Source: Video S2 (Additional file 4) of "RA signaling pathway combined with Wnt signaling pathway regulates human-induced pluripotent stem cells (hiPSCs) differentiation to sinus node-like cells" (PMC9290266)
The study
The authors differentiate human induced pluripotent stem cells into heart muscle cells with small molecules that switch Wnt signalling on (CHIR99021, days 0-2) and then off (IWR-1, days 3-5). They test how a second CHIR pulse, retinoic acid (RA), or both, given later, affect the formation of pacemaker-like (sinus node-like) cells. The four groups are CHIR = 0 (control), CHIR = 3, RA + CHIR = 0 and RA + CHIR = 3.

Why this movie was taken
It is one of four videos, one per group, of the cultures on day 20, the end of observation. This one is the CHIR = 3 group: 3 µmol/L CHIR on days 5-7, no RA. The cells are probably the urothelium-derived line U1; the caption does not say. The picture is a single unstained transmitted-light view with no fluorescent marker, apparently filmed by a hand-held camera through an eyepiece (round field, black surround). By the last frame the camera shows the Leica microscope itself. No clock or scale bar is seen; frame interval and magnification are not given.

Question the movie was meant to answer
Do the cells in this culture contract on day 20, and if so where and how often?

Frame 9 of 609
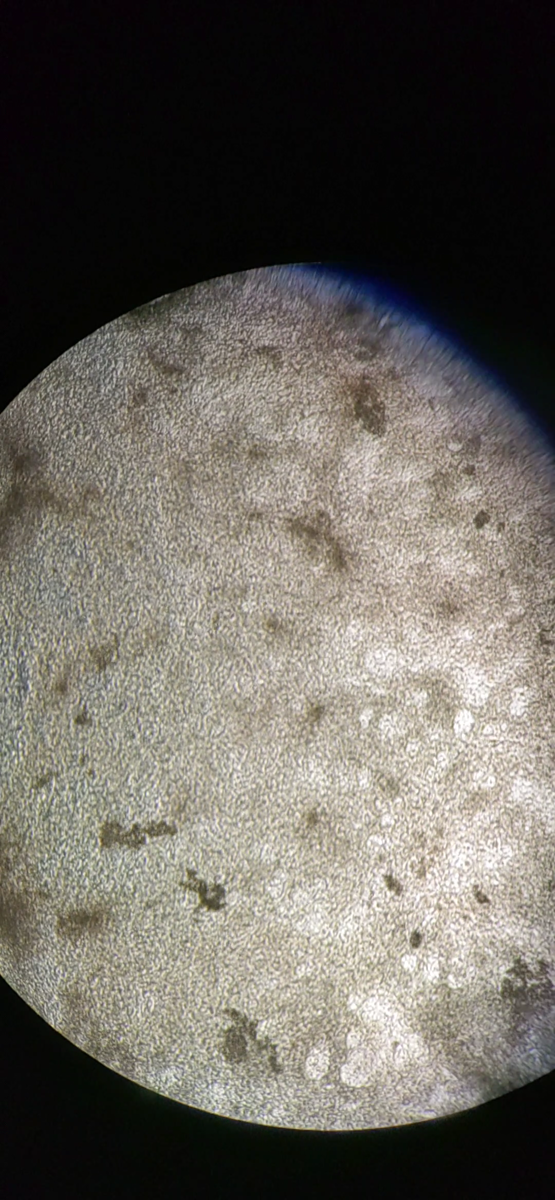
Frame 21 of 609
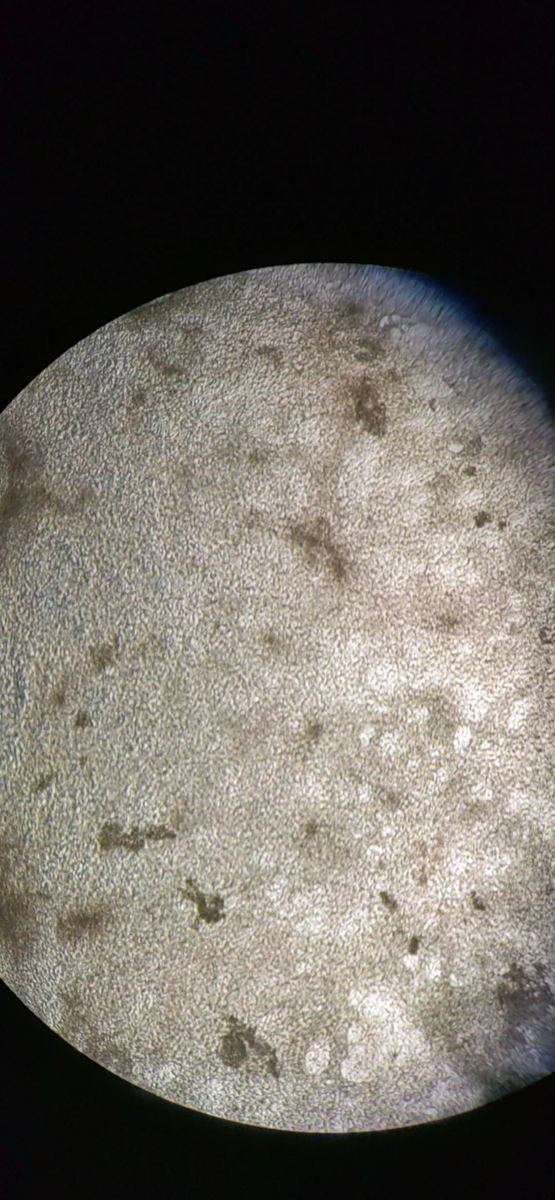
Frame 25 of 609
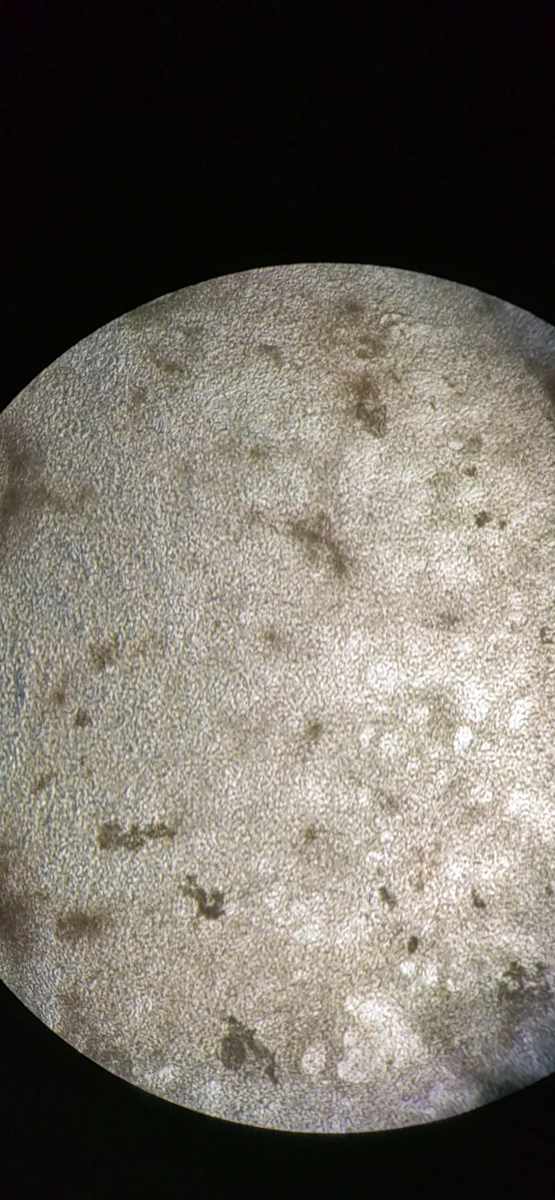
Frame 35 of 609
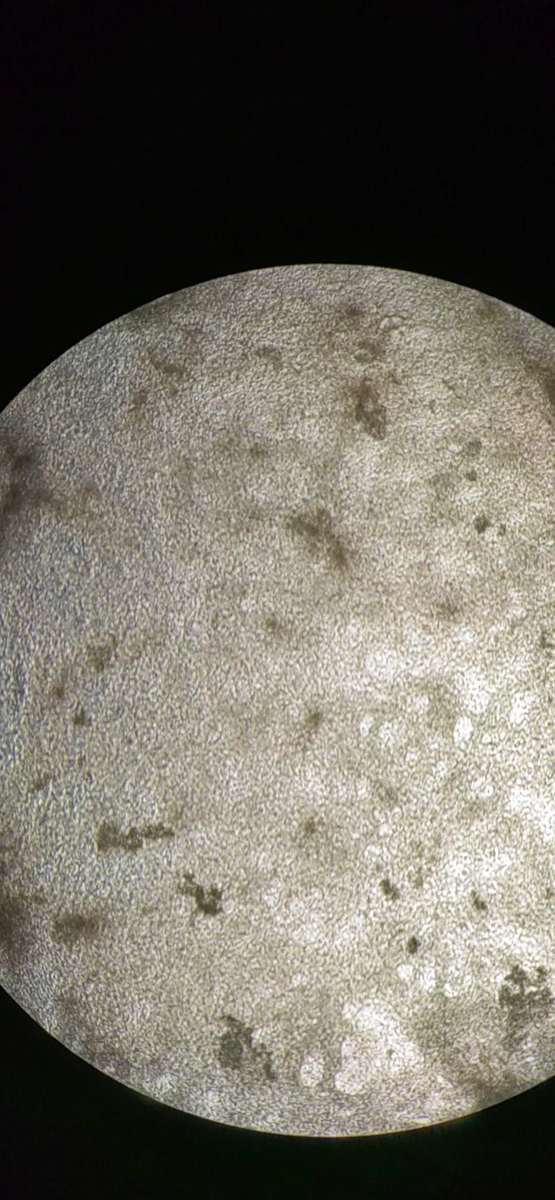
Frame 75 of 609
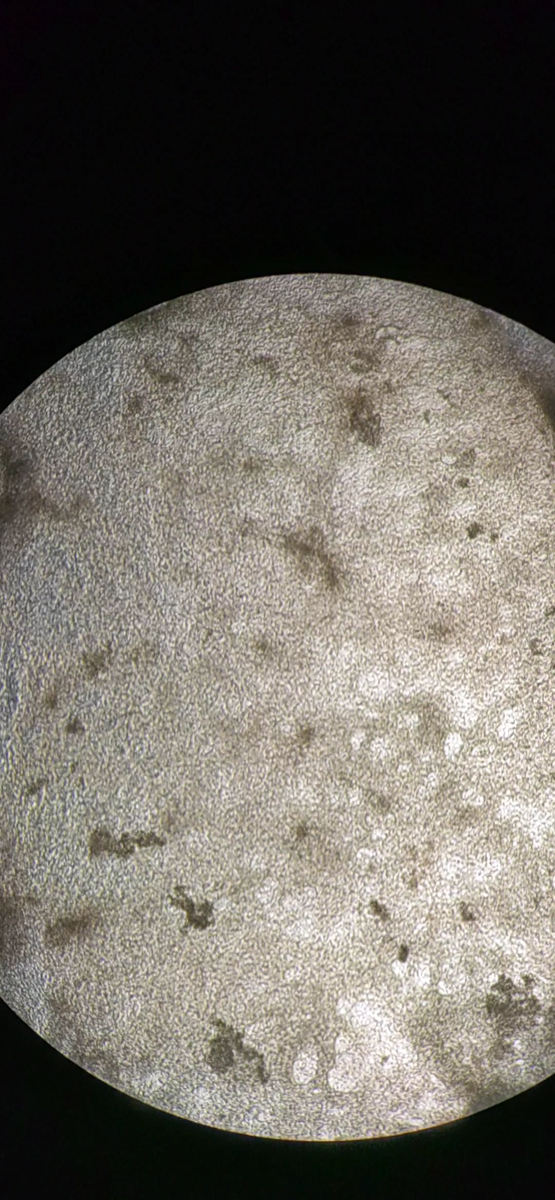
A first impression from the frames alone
Each beat passes down the sheet as a slow front that takes much of the cycle to cross the field. Seen: embedded landmarks turn later at each lower level, about 20 frames later at the lower margin than at the top, out of a 28.4-frame beat. At frame 591 the oblong clump has started back while the mid-sheet clump is still going down. The order is the same at every beat followed. Known: coupled cardiomyocyte monolayers usually contract almost together across a field of a few millimetres. Inference: conduction through very sparse gap junctions, or a calcium or mechanical wave. Poor coupling is a feature of sinus node tissue, but also of immature or fibroblast-rich cultures. Caution: displacement timing can exaggerate the delay, because tissue on opposite sides of a contracting band moves in opposite directions. Two bands contracting a little apart could therefore look like a smooth front. Notes 10 and 15 report that local shortening is also staggered, which supports a real delay, but its size is less certain than its order.

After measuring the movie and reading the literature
Each beat crawls across the heart-cell sheet
In this dish of lab-grown human heart cells, each beat is a narrow band of shortening that takes most of a beat cycle to cross the view, and the one control dish filmed does much the same in the opposite direction.

No voltage, calcium, gap-junction block, dish rotation or scale calibration is available, so the cause and the absolute speed are untested. What can be tested is the motion, and there the first reader was right: each beat crosses the sheet as a slow front.

I tracked about 300 patches against the eyepiece edge, which belongs to the microscope and not the cells. Tissue moves up to 16 px per beat; the edge moves a few tenths of a pixel at that rhythm. The turning time moves steadily downwards, by about 22 of 28.4 frames. The stricter test is shortening between neighbouring rows. In 22 of 22 row pairs a dominant dip of 3-6% slides down, about 25 frames over 672 px, with little beat-to-beat variation over 7-8 beats. The first and second harmonics give the same speed, 26.8 and 27.2 px per frame, which two standing bands would not. Two-dimensional strain agrees. Against this, 9 of 22 rows have a second minimum of unmeasured depth, and tracking fails around y=870-940.

All three other movies show staggered shortening, but only the control passes the same front test, so the clean front stands in 2 of 4 movies. The control wave runs upwards at 35-36 px per frame, taking a similar share of its cycle. RA alone and RA plus CHIR show ordered delays in other directions, but their harmonics disagree, and a third of the RA plus CHIR points look passively stretched. Different directions speak against a camera effect. The front in the control means it is not evidence of CHIR-induced sinus-node-like tissue, though one dish per group allows no group comparison.

Slowly conducted excitation is the likeliest cause but is inferred. For CHIR=3 the paper reports low sodium-channel message, a depolarised resting potential and a slow upstroke. These cannot be the whole cause: the control lacks the electrical changes yet is slow, and RA plus CHIR shares the slow upstroke yet looks fastest. Sparse gap junctions gain no support from Cx43 message, which is not reduced in CHIR=3. Stretch relay and variable contraction lag are not excluded.

At an assumed 30 frames per second the rate is 63 per minute, in line with Fig. 4a. An assumed 10x objective gives about 1.9 mm/s; 4x gives 4.5. The nearest paper opened, PMC9583221, measured 1.2 cm/s in hiPSC sinus-node-like and 3.1 cm/s in ventricular monolayers. Slow conduction in such tissue is thus known.

In what I read, and in Figs 3-5, the source paper uses the videos only for beat frequency. I judge this a genuine, unreported feature of this dish and the control dish, ordinary in kind; its striking speed needs a calibrated scale.

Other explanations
1. Two bands contracting slightly apart. Against: the dominant local dip moves through 22 of 22 rows and both harmonics give one speed. For: small second minima in 9 of 22 rows, depth unmeasured. About 4% for the main movie. Not excluded for RA+CHIR=0 and RA+CHIR=3, where the harmonics disagree.
2. Camera shake, rolling shutter or stabilisation. Against: the field stop is nearly still at the beat period, rolling shutter cannot exceed about one frame, and direction differs between movies. About 1%.
3. Passive elastic or viscous wave from a contraction outside the field. Against: displacement peaks mid-field (8 px) and falls to 1.5-3.6 px at the ends, while strain stays at 3-6%. An active, stretch-relayed wave is not excluded. About 10%.
4. Variable excitation-contraction lag. PMC7511828 saw contraction order depart from electrical order. Against: a smooth, constant-speed delay over most of the cycle. About 10%.
5. Slow-motion recording. Against: the rate at 30 fps fits Fig. 4a. The fraction of the cycle does not depend on frame rate.
6. Re-entry. One wavelength is about one field, so a circuit outside the view is possible. No reliable rotation centre was found; RA+CHIR=0 singularities lie in low-amplitude tissue. Not tested further.

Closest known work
NEAREST: PMC9583221 (opened, passages). hiPSC monolayers optically mapped: sinus-node-like 1.16 cm/s, atrial 1.61, ventricular 3.09 cm/s at day 7, somewhat faster at day 21. Same: slow conduction in immature hiPSC sheets. Differs: dye mapping of replated subtypes, and still roughly 2.5-6 times faster than this movie if the objective is 4x-10x. Left as new: only the label-free contraction front filling most of a cycle in these cultures, and a possibly lower speed that depends on an unknown scale.
PMC7511828 (opened, passages): motion vectors plus field potentials in hiPSC sheets; excitation crosses the sheet, contraction starts at several sites and forms a near-synchronous movement; contraction waves follow pacing. Same: label-free motion waves. Differs: no front lasting most of the cycle in the passages read.
PMC4585316 (opened, passages): mouse stem-cell-derived strands 5.5 cm/s; modelling needed low excitability plus about 96-98% less coupling.
PMC5715694 (opened, passages): embryonic chick heart 0.5-1.3 cm/s in slow segments.
PMC7070090 and PMC7031392 (not opened, listings): re-entrant waves in hiPSC tissue rings.
PMC10487143 (opened, speed keywords gave no match).

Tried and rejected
- A first tracking run with a 9 px search range clipped the motion and gave false flat bottoms; repeated with 16 px.
- The fall in displacement amplitude near y=904-936 was suspected to be biology; mixed patch phases there show mistracking.
- A rotor in RA+CHIR=0 was rejected for lack of a singularity in strong tissue.
- A single plane-wave speed for RA+CHIR=0 and RA+CHIR=3 was rejected: harmonics disagree.
- The CHIR=0 spectrum has an extra peak near 18 frames besides the harmonics; not explained or pursued.
- Texture spacing as a ruler (6.4 px in the main movie, 4.1-4.3 px in CHIR=0 and RA+CHIR=0; RA+CHIR=3 dominated by coarse structure) does not fix the objective and may reflect video processing.
- A first batch job on the other movies stopped after CHIR=0 and the rest were rerun.
- Comparing speeds between groups was rejected: one dish each, possibly different magnification.

